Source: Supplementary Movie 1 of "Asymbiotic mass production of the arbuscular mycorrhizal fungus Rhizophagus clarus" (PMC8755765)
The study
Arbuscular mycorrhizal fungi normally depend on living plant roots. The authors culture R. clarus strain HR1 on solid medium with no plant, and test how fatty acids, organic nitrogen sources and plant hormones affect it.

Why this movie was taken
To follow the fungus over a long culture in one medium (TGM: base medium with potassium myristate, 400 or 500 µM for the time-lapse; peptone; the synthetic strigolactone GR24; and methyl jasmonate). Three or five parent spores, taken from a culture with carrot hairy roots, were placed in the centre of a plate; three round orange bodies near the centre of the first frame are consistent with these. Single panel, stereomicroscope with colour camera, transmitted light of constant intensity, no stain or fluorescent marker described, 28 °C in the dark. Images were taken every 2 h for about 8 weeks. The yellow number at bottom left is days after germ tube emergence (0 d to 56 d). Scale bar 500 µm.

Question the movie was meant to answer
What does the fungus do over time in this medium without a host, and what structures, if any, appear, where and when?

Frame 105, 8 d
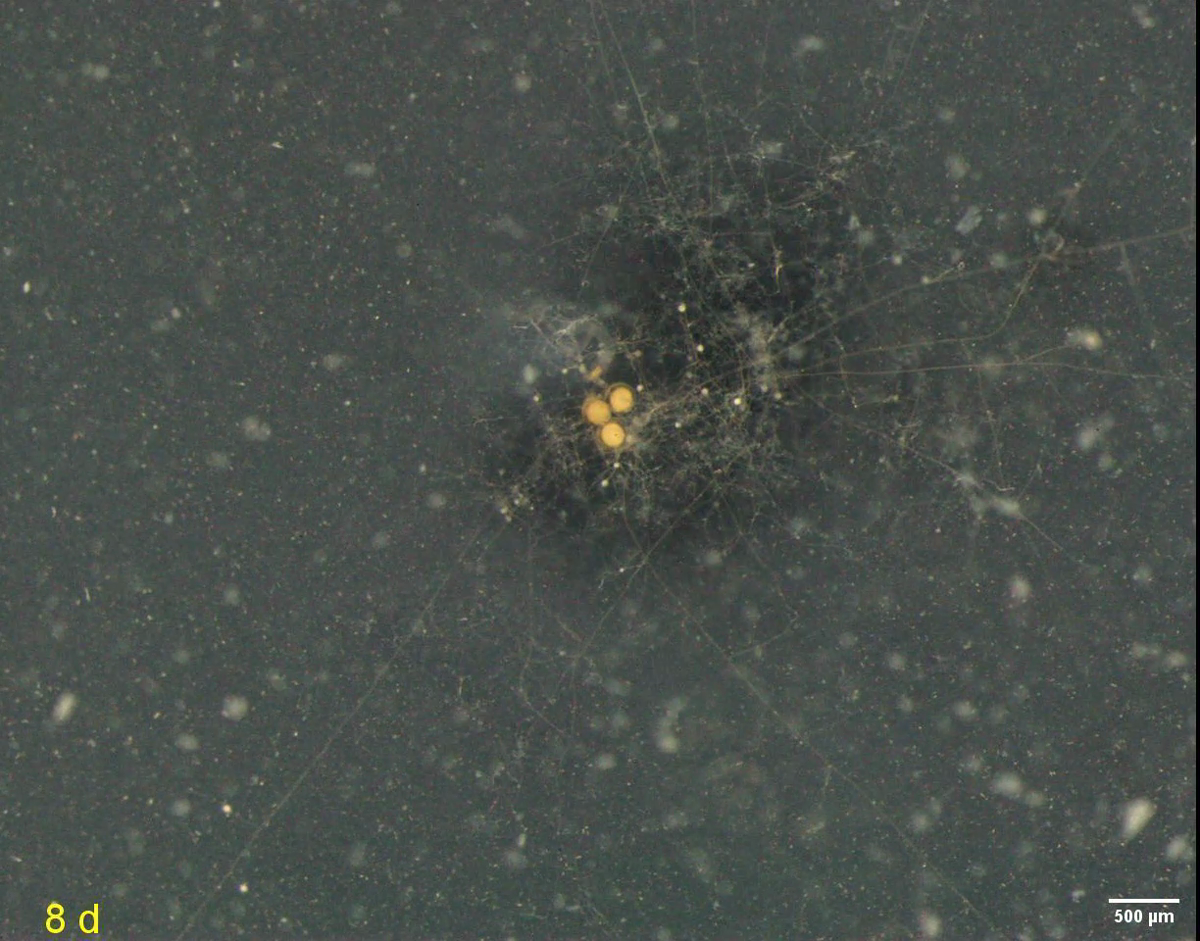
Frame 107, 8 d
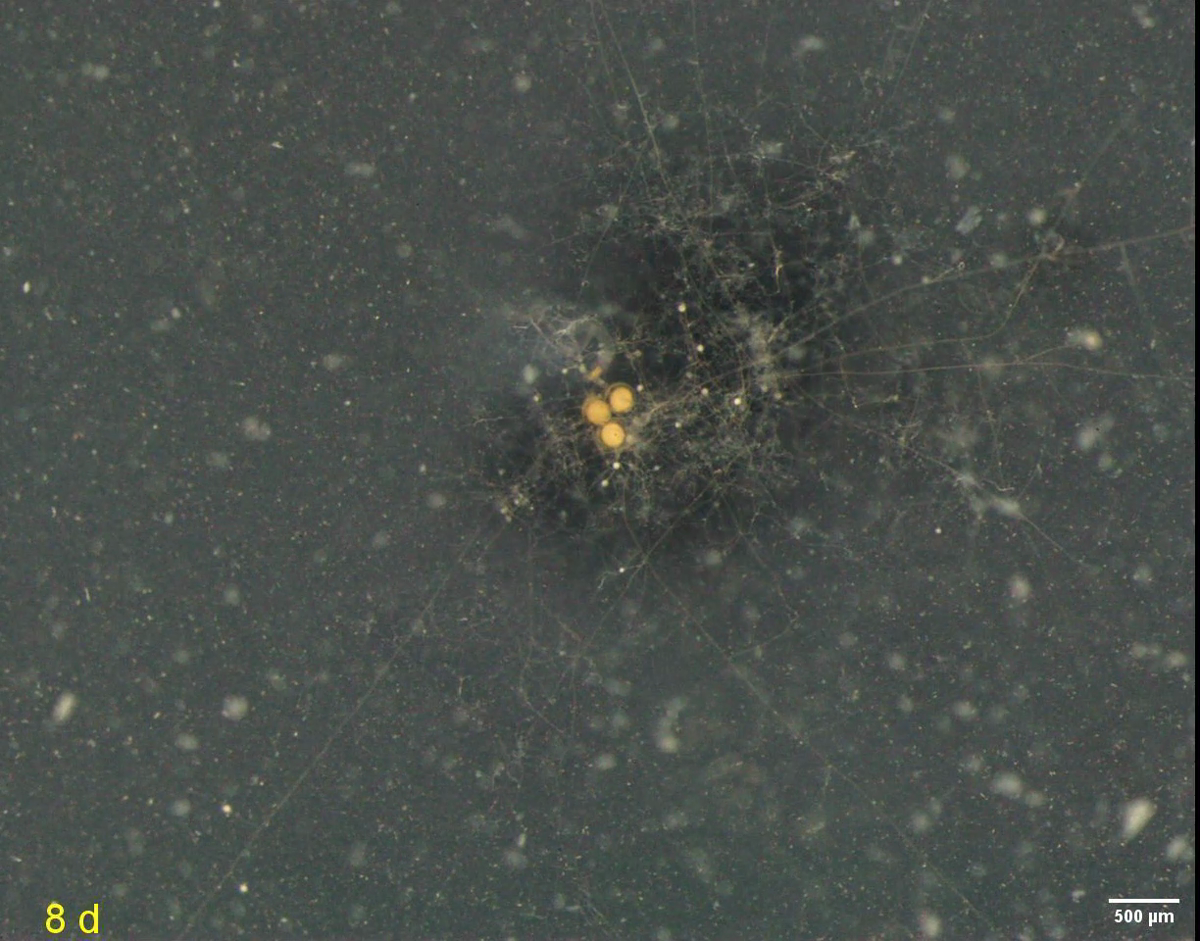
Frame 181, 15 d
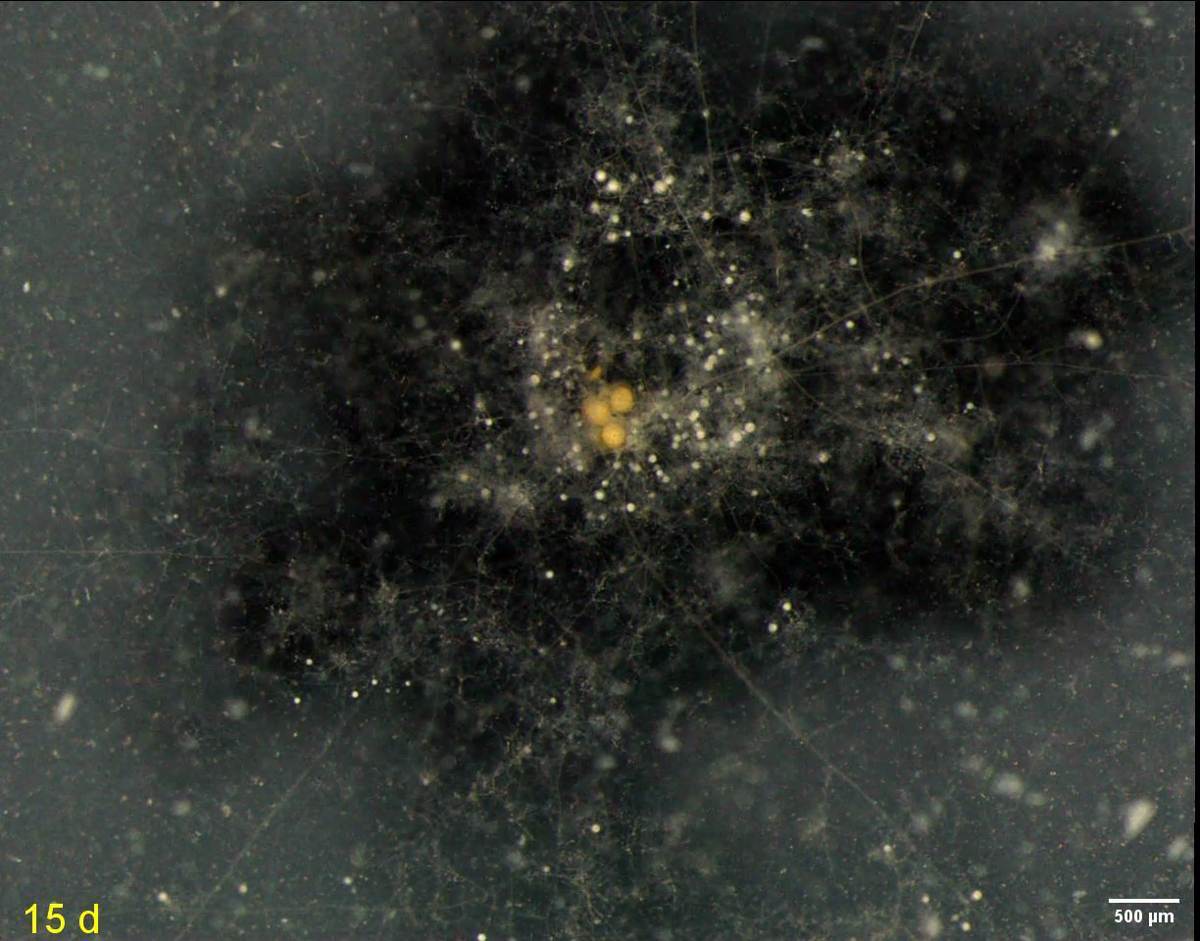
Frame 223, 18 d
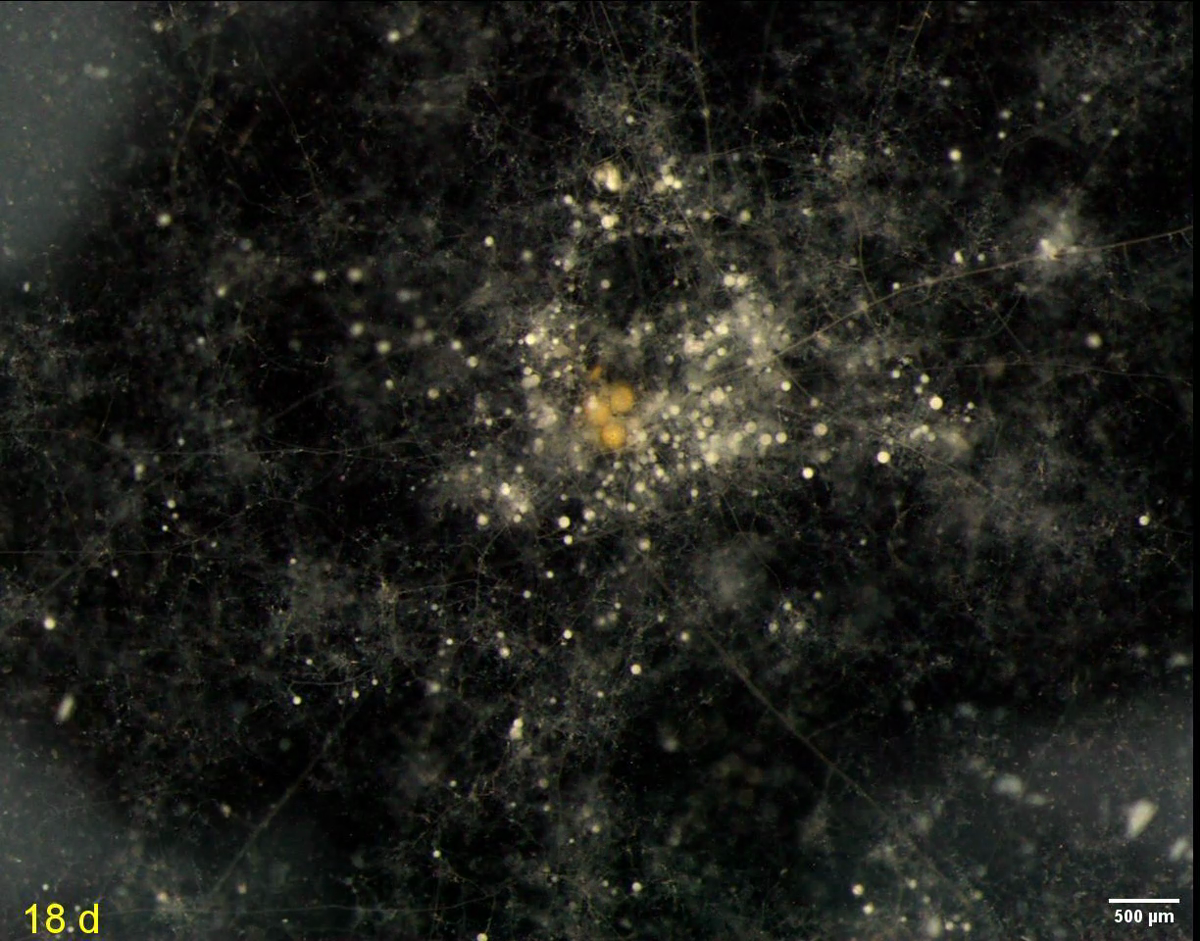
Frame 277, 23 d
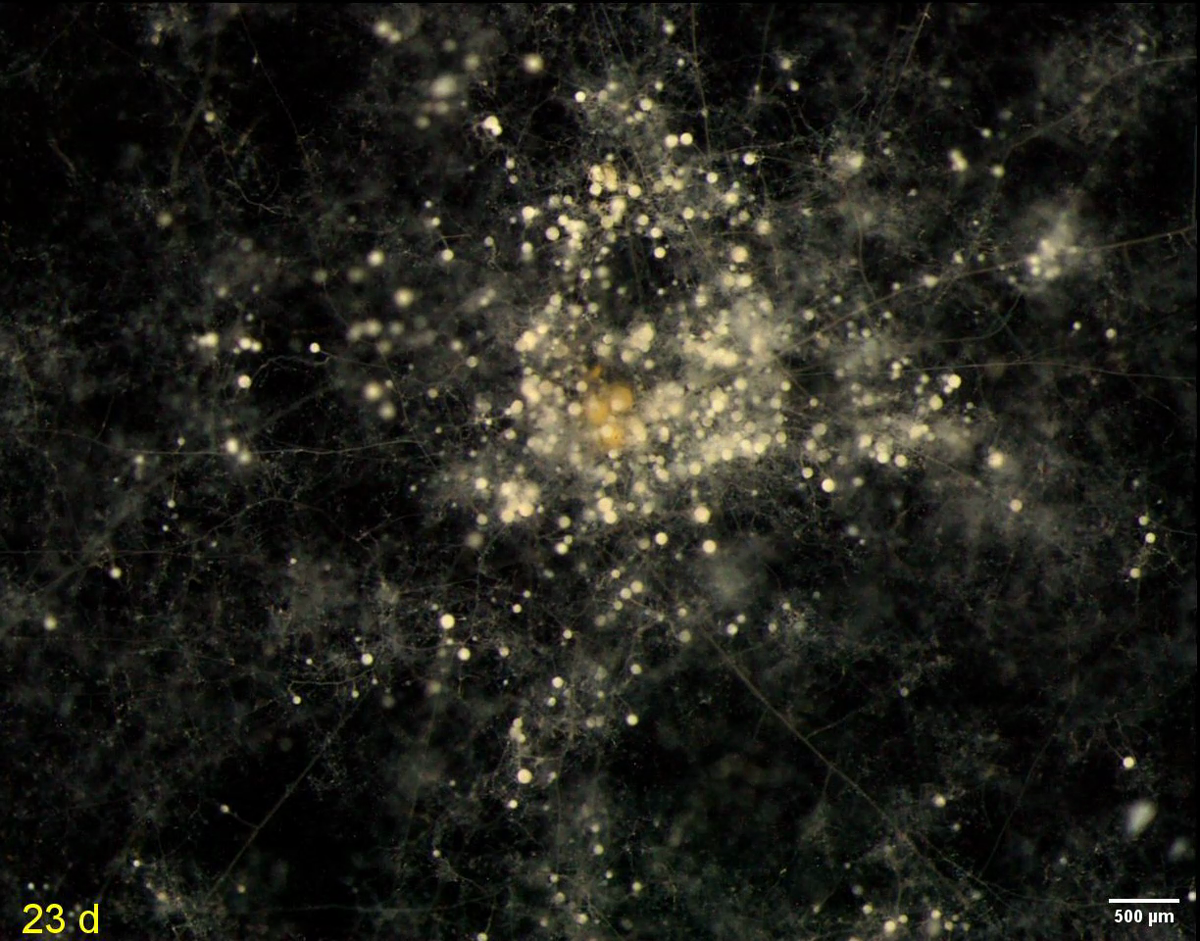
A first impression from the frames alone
Clearing advances as a sharp, lobed front and speeds up together with sporulation. Seen: the cleared zone is diffuse around tufts until about day 9, then expands with a fairly sharp lobed edge on days 11-16 and takes the whole field by about day 22. Bodies multiply faster after about day 12, in the same period. Some clearing reaches thinly branched ground. Inference: a depleting solute could dissolve a precipitate along a moving boundary, so the front may report nutrient capture by the whole mycelium. A secreted acid, chelator or enzyme acting on the haze is an alternative. Whether clearing drives sporulation is unknown.

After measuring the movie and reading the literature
Growing fungus clears cloudy gel in expanding front
In one filmed colony, a root fungus growing without a plant strips the cloudiness from its gel in an expanding lobed zone; clearing and new-spore formation pick up together, but clearing peaks days earlier, and the cloudiness is probably, though not proven to be, the fungus's fatty-acid food.

Limits first: one colony, no second movie, no fungus-free or myristate-free time-lapse, no chemical assay. The clearing is seen; its cause is inferred.

What is there. The gel starts cloudy, with coarse lumps and fine specks that become more distinct wherever the fungus has not arrived. From day 8-9 it darkens around branched hyphae, then the dark zone spreads as lobes: 6% of the field by day 11.7, 47% by day 15, 86% by day 19.7. Uncleared corners keep their brightness meanwhile, which excludes exposure. The edge speeds up from about 0.15 to 0.49 mm/day, but is a 1.5-1.8 mm gradient that does not narrow.

Sporulation. Births accelerate from day 13, and haze was not hiding them. Rates rise together to day 15 (r=0.90), then part (r=-0.26). Clearing peaks at day 14.5; births at day 19 (bootstrap 17.0-24.5), and in 15 of 15 field blocks the median birth is later than day 14.5. The field edge truncates clearing, so the lag is indicative. Against local triggering, shuffled birth times give the same share of pre-clearing births, some spores clearly arise in haze, and the corrected matched test had too few births.

Probable cause. Solid material dissolves: 54 of 58 lumps lose half their contrast after the surrounding haze is half gone, median 2.2 days later, and 56 of 58 keep at least 90% ahead of the front. Calcium and magnesium exceed myristate, so an insoluble soap is expected. In stills, no-myristate gel is dark, sparse-colony myristate gel hazy, and a second R. clarus colony on myristate plus peptone sits in dark gel with haze beyond it. Spore fat is over 90% myristate. Uptake of dissolved myristate, with the solid store redissolving, is the simplest account. A secreted solubiliser would look the same. R. irregularis on the same medium, with coils, still lies in hazy gel at 8 weeks: this argues against ageing, but also shows that hyphae alone need not clear the gel.

Status. The source pictures a clear zone (Supplementary Fig. 2b) but never mentions or measures it. My searches found no other report; the key 2020 uptake paper could not be opened. Clear zones on opaque substrate are a familiar kind of result. Its value is as a possible non-invasive readout of lipid capture. Decisive tests: myristate-free and heat-killed plates, and fatty acid, calcium and pH measured across the edge.

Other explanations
1. Secreted chelator, surfactant or enzyme on the haze (soap or peptone protein), 15%. For: images cannot separate it from uptake; explains lump order and the non-clearing R. irregularis plate. Against: a freely diffusing small molecule should spread centimetres in days (established knowledge), yet lumps ahead of the front were intact. A wall-bound or large agent is not excluded.
2. Secreted acid, 8%. Against: 10 mM MES pH 6.5; acid turns soap into poorly soluble myristic acid. If haze were calcium phosphate acid could work, but KH2PO4 is 4.8 mg/l (peptone phosphate unknown). pH not measured.
3. Ageing of gel, 2%. Against: uncleared corners stay hazy until reached; TGM gel with R. irregularis still hazy at 8 weeks.
4. Light, exposure, focus, splice, <2%. Against: unchanged brightness in uncleared areas of the same frames, no drift.
5. Shading by hyphae, 2%. Against: sparse ground goes black and lumps vanish.
6. Clearing triggers spores locally: unsupported. Shuffle null. The day-by-radius matched test gave ratio 0.51 (births rarer in cleared gel), but its montage showed many 'hazy' births were in spore glow; the corrected version had only 14-19 births, ratios 0.54 to 14 by threshold, none significant.
7. Spores merely unmasked: rejected.

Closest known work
PMC8755765 (source, opened): nearest. Same culture; infers myristate uptake and shows C14:0-rich spores, and Supplementary Fig. 2b pictures a clear zone without comment. New here: the moving clearing measured over time, the haze-then-lump order, and the colony-scale lag to spore births.
PMC10652774 (opened by search terms): R. irregularis with 5 mM potassium myristate; cites uptake and suggests hyphae absorb myristate before sporulating. No precipitation or clearing wording.
Sugiura et al. 2020: not in the open collection under the id tried; NOT read, and could mention precipitate.
PMC10964749 (abstract only): AM hyphae time-lapse in microchips; no lipid depletion in abstract.
PMC8397495 (opening only): mineral-solubilising fungi, the general kind of result.

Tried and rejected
Artefacts: brightness shift, drift, duplicates. Unmasking of spores (32). Front sharpening in space: not supported (5). Local spore-clearing coupling: shuffle null (9); birth hazard rises with time since clearing but is confounded by colony age (9); matched test went the other way (36), was contaminated by spore glow (38), corrected version underpowered (39). Gel ageing: against it, hazy TGM gel at 8 weeks (41). Acid: judged unlikely, not measured.

